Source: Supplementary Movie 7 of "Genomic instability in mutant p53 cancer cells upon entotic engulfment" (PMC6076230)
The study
The authors co-culture human cancer cells that differ in p53 status and follow cell-in-cell structures, in which one living cell lies inside another (the host).

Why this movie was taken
It is one of a set following host cells after engulfment. Cells are A431 epidermoid carcinoma cells, either CRISPR control (mutant p53 R273H) or CRISPR p53 knockout, labelled with eGFP (green) or mCherry (red). The colours mark the two co-cultured populations and are not p53 reporters; which colour carries which p53 status is not stated for this movie. Single panel, live fluorescence time-lapse in 2D; the methods give one image every 10 min. 77 frames; no clock or scale bar is visible in the frames supplied.

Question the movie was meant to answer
What happens over time to a host cell that contains another cell, and to the cell inside it?

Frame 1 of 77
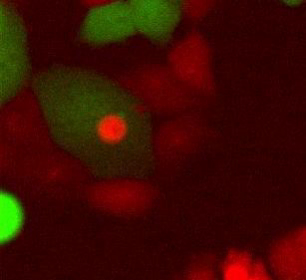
A cell-in-cell pair is already established here: a large, spread eGFP-labelled A431 host appears to hold a compact mCherry-labelled body in its cytoplasm. Neighbours of both labels surround it, as expected in a co-culture, but the labels identify populations and do not report p53. In other epithelial cancer cells, such structures often arise by entosis, in which a cell adheres through cadherins and uses Rho–ROCK-driven actomyosin contraction to push into its neighbour, ending up in a host-membrane vacuole. The inner cell may then survive, escape, or die as lysosomes fuse with the vacuole, while its bulk can obstruct host cytokinesis. The experiment asks which fate follows for each partner.

The host is in interphase-like form, broad, angular and in contact with its neighbours, with dim eGFP, probably because it is thinly spread. The inner body is smooth, round and only about a quarter as wide as the host. A living cell that has rounded up after losing its attachments and a shrunken, dying one would both look like this, so its viability is open. Its strong mCherry does not settle the matter, because mCherry resists acid and can persist in lysosomal compartments. The host's eGFP drops to roughly half over the body, as if the body displaces host cytoplasm, which favours a cell lodged inside over one lying on top. A single 2D view cannot prove it; whether it travels with the host will test this.

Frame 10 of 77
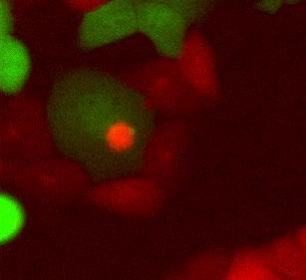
The host draws in its far corner, on the side away from the inner body, over about 90 min. It becomes rounder with almost no loss of footprint, most likely by local loss of adhesion and actomyosin retraction. It keeps broad contacts with its mCherry neighbours and its eGFP stays dim, so this looks like interphase remodelling rather than mitotic rounding or death. A slightly brighter central zone, probably the thicker nuclear region, now lies beside the inner body.

The inner body shifts slightly in the direction of the host's retraction and stays within its outline, which modestly supports internalisation. Its size and strong mCherry barely change, so neither escape nor rapid degradation is under way. The dark hole it made in the host's eGFP fills in over the first hour, so more host cytoplasm now lies above or below it; a small shift of the body in depth, or a thicker host there, would do this. A small eGFP-rich patch persists at its rim, perhaps host cytoplasm squeezed around a vacuole.

By contrast, a nearby eGFP cell abruptly becomes compact and brighter late in the interval, with a second lobe beside it. It may be dividing, but it is cut off by the field edge.

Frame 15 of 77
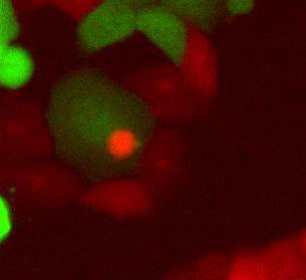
The host holds steady over these 50 min: it keeps its compact interphase form, dim eGFP and contacts with the mCherry neighbours, with no rounding or furrow. The retraction seen earlier has therefore largely stopped, leaving a stable, attached cell.

The inner body remains round, similar in size and strongly mCherry-positive, moving only slightly inside the host outline. Neither release nor obvious breakdown is under way, though mCherry's resistance to acid means vacuole acidification could go unseen. The eGFP-rich speck stays at its rim, now on the side toward the host's nearest edge. That persistence suggests a structure attached to the vacuole, perhaps trapped host cytoplasm or a small eGFP-containing fragment.

Outside the pair, the very bright, rounded eGFP cell at the field edge changes from smooth to ragged around frame 13 and then recedes, with a small particle visible nearby by frame 15. Blebbing is likely, from apoptosis or from cortical activity at mitotic exit; most of the cell lies out of view, so the two cannot be separated.

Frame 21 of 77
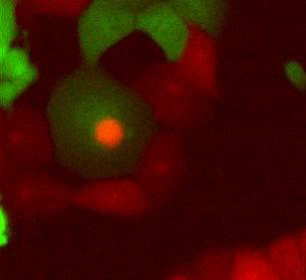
The host's inner body moves inward while the host itself stays put, attached and interphase-like. The mCherry body is nearly stationary until about frame 19, then shifts toward the brighter central zone by frame 21, roughly a sixth of the host's width. Dynein pulling a vacuole along microtubules toward the centrosome could do this, as it does for phagosomes in other cells, but drift of a body on top of the host is not excluded. Its higher eGFP signal probably comes from thicker host cytoplasm along the light path. Its size holds, and the rim speck dims but travels with it on its trailing side.

An eGFP neighbour extends a tapering process that meets the host's edge. The smooth, round eGFP cell beside the host divides: it furrows at frame 18, separates into two lobes at 19, and its daughters respread with ragged, pointed projections by 21. A cell without a visible inner cell can therefore furrow and part cleanly here, a useful comparison for the host, although the two daughters soon press together again at the field edge.

The other bright edge cell still blebs after about 80 min, which favours death over brief mitotic-exit blebbing.

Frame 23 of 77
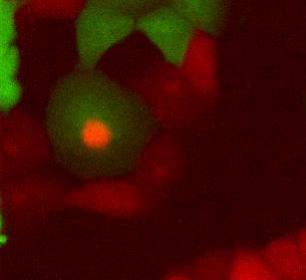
The inner body keeps travelling through a host that stays put. Over these 20 min it moves about another eighth of the host's width, while the host's outline and contacts with its mCherry neighbours barely change. It now sits against the eGFP-brighter central zone, on a different side from before, so it seems to skirt the thick perinuclear region rather than simply move toward it. This fits a vacuole carried by microtubule motors or cytoplasmic flow, but a shift or rotation of the host nucleus could contribute, and a body crawling or drifting over the host is still possible.

The body stays compact and strongly mCherry-positive, with no clear shrinkage, fragmentation or release. The host shows neither rounding nor a furrow, so it is not visibly entering mitosis or dying.

The eGFP neighbour's process still touches the host. The bright eGFP cells at the nearby field edge draw back into smooth lobes, and the ragged edge cell recedes further, leaving a small rounded bleb or fragment in view.

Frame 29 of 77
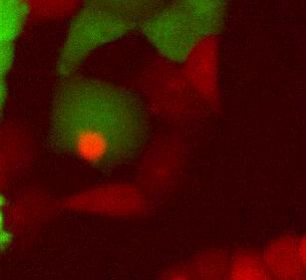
The host begins to contract and thicken after holding nearly steady for most of the hour. Its margin nearest the inner body starts pulling in around frame 28. By frame 29 that side has withdrawn, opening a gap to the mCherry neighbours, and the host's eGFP is brighter as its cytoplasm gathers into a taller, smaller footprint. Adhesion loss with actomyosin contraction would do this. It could be the start of mitotic rounding, but the host is still angular and partly attached, so another local retraction or early death-related shrinkage remains possible.

The inner body drifts only slightly toward this margin, and the host edge retreats to meet it, leaving it at or just across the visible border. It stays round, compact and strongly mCherry-positive, so this is not clear evidence of escape; a vacuole bulging at the edge and a body lying on the host would look alike here.

The eGFP neighbour's process slides along the host and narrows to a distinct tip at its corner. Beaded eGFP fragments reappear where the ragged edge cell was, further favouring that cell's death.

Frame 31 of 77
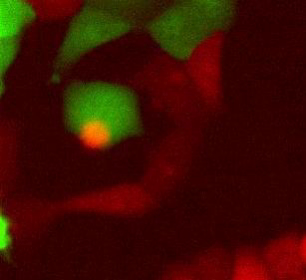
The host is now rounding up as a whole, so the one-sided contraction noted last time was the start of a general retraction. Over 20 min its margins withdraw on nearly every side, its footprint shrinks by roughly a third, and its eGFP brightens steadily as the same cytoplasm gathers into a thicker cell. The smooth outline, without blebs or fragments, makes mitotic rounding the leading explanation: in other cells, adhesions disassemble while RhoA-driven cortical tension and osmotic pressure round the cell. A remaining pointed corner shows that rounding is incomplete, and early death-related shrinkage is not excluded.

The inner body is carried along with the retracting edge, keeping its size and round shape, which strengthens the case that it is held by the host. Its eGFP signal rises on the host-facing side, probably from thicker host cytoplasm in the light path, while its outer rim bulges past the border with no detectable eGFP around it. It stays attached, so full release has not happened, but any host cover on the outer side must be very thin.

The eGFP neighbour's process loses visible contact with the host, ending in a small bead.

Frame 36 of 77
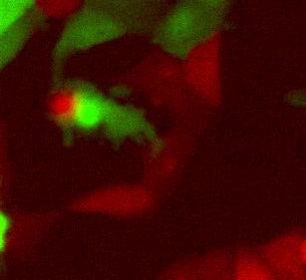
The host leaves its rounded state abruptly, probably by exiting mitosis in a strongly blebbing, contorted division. Through frame 35 it goes on rounding and brightening without a furrow, about 70 min from first retraction, which fits mitotic rounding and metaphase. Thin projections show at frame 35, perhaps retraction fibres. Within the next 10 min the cell stretches into one compact, very bright eGFP lobe and a dim, ragged one that spreads over new ground, with a nearly detached piece. Violent cortical contraction and polar blebbing at anaphase would do this. Apoptotic blebbing remains possible, but the total eGFP is almost fully kept and the footprint grows by about half rather than shrinking. The bright lobe holds roughly 60% of the eGFP, so it looks denser mainly because it is taller.

The mCherry body stays round and intact but swings more than its own diameter, ending beside the bright lobe with far less eGFP overlap. Thin host arms flank it on either side, so it sits in a notch at the host's edge and expulsion is not established. Whether its bulk disturbs the division is a guess. The eGFP neighbour's process lengthens again and reaches the pair.

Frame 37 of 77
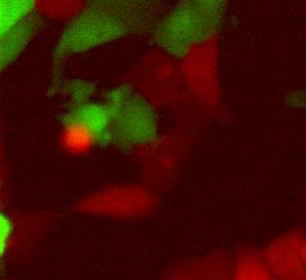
The host now looks more like a cell finishing a blebbing division than one breaking apart. Within 10 min the dim, ragged side becomes a broader, smoother lobe that appears to spread, while the compact lobe beside the inner body loses its intense eGFP brightness, probably by flattening. A cleft with narrow eGFP links separates them, and the piece that seemed nearly detached is now continuous with host material. The two lobes now cover similar areas and share the host's eGFP nearly equally, so they differ in height and spreading more than in cytoplasm, as expected from a roughly central furrow. Recovery of adhesion after more than an hour of rounding fits mitotic exit, when cortical contractility commonly causes blebbing. Death of the compact, irregular lobe remains possible, and complete cytokinesis is unproven.

The mCherry body swings around the compact lobe but stays round and attached to it. More eGFP now overlaps it, suggesting host cytoplasm above, below or around it, so that lobe is probably keeping it rather than releasing it. Whether it disturbs the furrow is a guess.

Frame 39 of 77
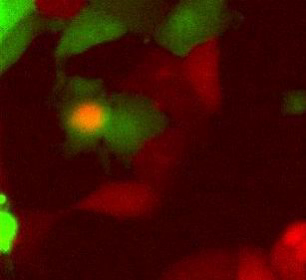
The host's two lobes both reattach and respread, which strongly favours mitotic exit over death. Over 20 min the compact lobe loses its bright, thick form and spreads a dim, ragged margin around the inner body. Its partner widens and becomes angular as it regains contact with the mCherry neighbours. The blebs smooth out and thin processes remain at the base of the cleft, as expected when daughters rebuild adhesions after mitosis. The lobes still abut with eGFP between them and share it in similar amounts, so a cytoplasmic bridge, or a failed cytokinesis leaving one binucleate host, remains possible.

The mCherry body moves from the rim of the compact lobe to its middle, where that lobe's brightest eGFP had been, and is now bordered by host cytoplasm on all sides. Its eGFP overlap rises sharply, probably from cytoplasm above or below it. This puts it back within one lobe, close to the cleft and still intact, though a body rolled on top would look similar.

The bright eGFP edge cell puts out a round bleb or fragment.

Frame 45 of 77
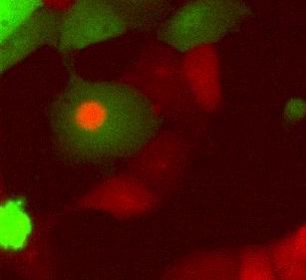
The host appears to fail cytokinesis: its two lobes merge back into one cell. The cleft becomes shallower as the lobes spread through frame 42, then disappears within about 10 min. By frame 45 a single smooth oval margin encloses continuous, evenly dim eGFP. The merged cell carries about as much total eGFP as the host did before rounding, so no lobe has been lost. This fits furrow regression before abscission. If the chromosomes had segregated, the host would now be binucleate, but there is no nuclear marker, and two tightly overlapping daughters are not fully excluded.

The mCherry body stays round and intact, next to where the cleft closed. At frame 42 a dark slit lies between it and the other lobe. In other entotic cells, an internalised body can block cytokinesis by physically getting in the way (PMC10907354); its position here fits that, but does not prove it. Its eGFP overlap falls, mostly by frame 40, probably as the host flattens, and it then shows as a faint shadow with host cytoplasm on every side, as expected of a cell embedded in the host.

The bright eGFP edge cell moves further into view with a knobbly, blebbing surface, yet keeps its eGFP, so any death has not ruptured it.

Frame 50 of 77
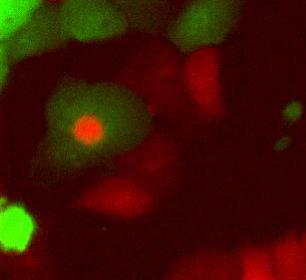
The host stays a single spread cell and turns to exploring the free space beside it. The cleft does not reopen over 50 min, and one continuous eGFP cytoplasm persists, which strengthens the case for failed cytokinesis; binucleation remains an inference without a nuclear marker. Thin, dim sheets push out on the side away from the mCherry neighbours at frames 46–47, largely withdraw at 48, then extend further by 50. These look like lamellipodia, probably driven by Rac–Arp2/3 actin assembly, with the retreats reflecting weak adhesion. The opposite margin draws back slightly, so the host may be starting to polarise, and it appears viable.

The mCherry body shifts about half its diameter, staying round and intact. Its shadow in the host's eGFP deepens, from almost nine-tenths to about two-thirds of the level around it, while bright host cytoplasm encloses it on every side. It therefore takes up more of the host's thickness, probably because the host thins as it spreads. This is good evidence that it is lodged in the host, with neither release nor visible breakdown.

The eGFP neighbour's process loses contact at frame 46. The bright edge cell becomes less knobbly but keeps its eGFP, so its fate stays unresolved.

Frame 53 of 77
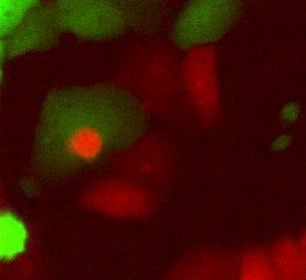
The host tries out a leading edge and then partly abandons it. Through frame 52 the thin sheet facing the free space lengthens and takes on more eGFP, so cytoplasm is probably flowing in behind the actin-rich front. Within the next 10 min the tip pulls back, leaving a dim eGFP patch just beyond the new margin. This patch could be a still-tethered adhesive tip or a shed piece of cytoplasm; any thin link would be too faint to see. The flank beside it fills out and straightens, so the cell spreads into a broader, angular shape rather than collapsing. Unstable adhesion followed by actomyosin retraction would explain this. The cleft stays closed, again favouring one undivided host.

The mCherry body shifts toward the host's margin next to the mCherry neighbours, but eGFP cytoplasm still borders it. It remains round and bright, with a faint eGFP-mixed rim on one side at frame 53, so neither release nor clear breakdown is visible. The bright edge cell rounds further, still retaining eGFP.

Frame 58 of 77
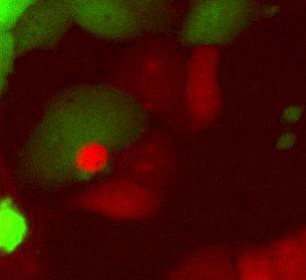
The host's cover over the inner body thins away, the first step toward opening. eGFP over the mCherry body falls from about 70% of the level around it at frame 53 to about 10% by frame 56, so almost no host cytoplasm is left above or below it. Over the same time the body moves about half its diameter toward the margin near the mCherry neighbours, then almost stops. A thin, patchy eGFP rim still runs along its outer side, so it remains at least partly enclosed and has not been released. A vacuole pressed against the host's edge, stretching the cortex over it, would look like this. The body remains compact and bright, without clear breakdown.

Elsewhere the host abandons its narrow tip and advances again on a broader front. The faint eGFP patch beyond its margin is gone within 10 min, either reeled back in or lost from view. From about frame 56 a dim, fan-like sheet spreads toward the free space while the flank beside it draws in, so the cell elongates, as a viable, polarising cell would. No cleft returns, which is still consistent with one undivided, possibly binucleate cell.

The bright edge cell grows a ragged protrusion yet retains eGFP.

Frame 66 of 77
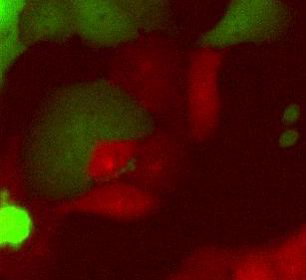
The inner cell is alive and appears to be escaping. Its compact mCherry sphere becomes oval around frames 61–62, then angular by 66, with about 1.8 times its former footprint. Its peak signal drops by nearly a third while its total mCherry stays the same, as expected when a rounded cell flattens, and a small bright spot emerges like those in the mCherry neighbours, probably a perinuclear compartment. Swelling of a dying cell is less likely, because it gains straight edges and corners and mCherry neither leaks away nor spills into the host.

The host opens into a crescent around it. At frames 62–64 a thin eGFP rim completes a nearly continuous ring round the inner cell, the clearest sign in this movie that host cytoplasm enclosed it. The rim stretches as the cell spreads, parts at one end by frame 65, and by 66 is a beaded strand held to the host by a faint thread. Renewed adhesion and actin-driven spreading probably drive the exit. In other cultures 12–18% of internalised cells were released, looked normal and could divide (PMC10907354). The host's fan-like sheet merges into a broad rounded margin as it spreads slightly wider with its total eGFP unchanged, so it seems to survive, still without a cleft.

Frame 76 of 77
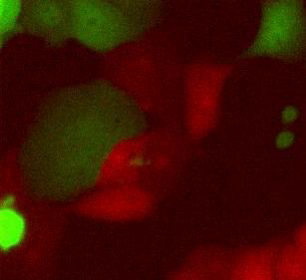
The inner cell completes its apparent escape and joins the mCherry cells beside the host. Over about 100 min it goes on flattening and dimming toward its neighbours' brightness, while the deep host pocket opens into a shallow, smooth concavity, mostly by frame 73. The two cells then meet along one simple border, probably as the released cell adheres and spreads and the host's cortex straightens. Its retained mCherry and spread shape argue that it survived, although its edge with the neighbours is now hard to trace.

The eGFP strand loses its last thread to the host by frame 67, then gathers into a compact patch among the mCherry cells while keeping its total eGFP. It is probably host rim torn off during exit, and may be stuck to or taken up by a neighbour. Its steady eGFP, which acid would dim, argues against delivery to a strongly acidic lysosome so far.

The host remains broad, smooth and eGFP-positive, with no renewed cleft about five hours after its lobes merged. It therefore outlives both the failed division and the exit, probably as a binucleate cell, though no nuclear marker confirms this. The rim that had ringed the inner cell makes a cell merely pressed into the host's surface less likely, but a cup left open above or below cannot be excluded in 2D.

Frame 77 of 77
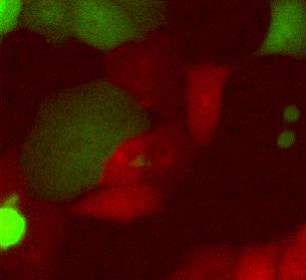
The pair does not visibly change in these last 10 min, so the separated arrangement is holding. The host stays broad and evenly eGFP-positive, with no cleft, rounding or blebbing, and its border with the mCherry cell keeps the same shallow curve. The cell that left remains flattened against it, neither rounding up nor re-entering. This argues for a settled cell-cell contact rather than a brief excursion, though one interval is a weak test.

The small eGFP patch stays among the mCherry cells without spreading or fading. It is therefore probably a membrane-enclosed fragment of host, whether stuck to a neighbour or taken up by it.

Over the whole movie, both partners appear to survive: the host through a probable failed cytokinesis, and the inner cell through release. Binucleation, true internalisation, and any role of the inner body in blocking division remain inferences without nuclear or membrane markers and depth information. p53 status cannot be assigned to either cell.

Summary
An eGFP-labelled A431 host appears to hold a rounded mCherry cell, probably in an entotic vacuole. For about 4.5 h the host stays spread while the inner cell shifts within its outline. From about 4.5 h (frame 28) the host retracts, rounds and brightens, most likely entering mitosis as adhesions loosen and cortical tension rises. At 5.8–6.0 h (frames 36–37) it blebs and forms two lobes that share its eGFP about equally, with the inner cell against one. The lobes respread, but their cleft closes soon after 6.8 h (frame 42), leaving what looks like one cell with all of the host's eGFP by 7.3 h (frame 45). This fits failed cytokinesis, with binucleation inferred. The host then extends and withdraws thin sheets, showing that it remains active. By about 9.2 h (frame 56) almost no host cytoplasm covers the inner cell, which nears the host's edge behind a thin eGFP rim. From about 10 h (frame 61) it flattens and dims with no loss of total mCherry, the rim parts at about 10.7 h (frame 65), and the host opens into a crescent. By 12.5 h (frame 76) the inner cell lies spread among the mCherry cells, leaving a broad, eGFP-positive host at the end (12.7 h).

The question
The movie answers this partly. The host survives a probable mitosis, divides abnormally and apparently returns to a single cell (frames 28–45), then outlives the inner cell's exit. The inner cell stays compact for about 10 h, then spreads and leaves, apparently alive (frames 61–76). Survival of both is the best-supported conclusion, although only about 5.5 h follow the failed division. Internalisation is well supported by the inner cell's shadow within the host's eGFP (frames 43–53) and the rim around it (frames 62–64), but 2D images cannot prove complete closure. Binucleation cannot be shown without a nuclear marker, and one pair cannot show that the inner cell blocked division. Because the labels do not reveal p53 status, this movie alone cannot address p53's role.

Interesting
1. The host's cover over the inner cell thins only about 2 h after its lobes merge. Host mitosis may weaken the vacuole or its cortex, permitting release. Confidence is low: in Supplementary Movie 3 an inner cell leaves without its host first rounding on screen, and in Supplementary Movie 8 one stays inside long after a first failed division. Imaging vacuole membrane and host actin in many pairs, with and without host mitotic arrest, would test this.

2. A small eGFP patch remains among the mCherry cells after the exit (frames 67–77), following a host rim that stretched around the inner cell, parted and detached. The escaping cell may tear off host rim, which a neighbour could keep or engulf. Confidence is high that it is host-derived and low that it is taken up; its eGFP stays steady for nearly 2 h, which argues against an acidic lysosome. Confocal imaging with membrane and lysosome markers would distinguish these.

3. The host's furrow regresses although its two lobes hold similar amounts of eGFP, whereas a neighbouring eGFP cell parts cleanly (frames 18–19). The inner cell may therefore obstruct late furrowing or abscission, beside which it lies, rather than push the furrow off centre. Elsewhere, entotic MCF7 hosts are more often multinucleate than single cells (PMC5505699). One pair gives low confidence, and intrinsic chromosomal instability could do the same. Labelled chromatin, tubulin and myosin in hosts and inert-bead-loaded controls would test it.

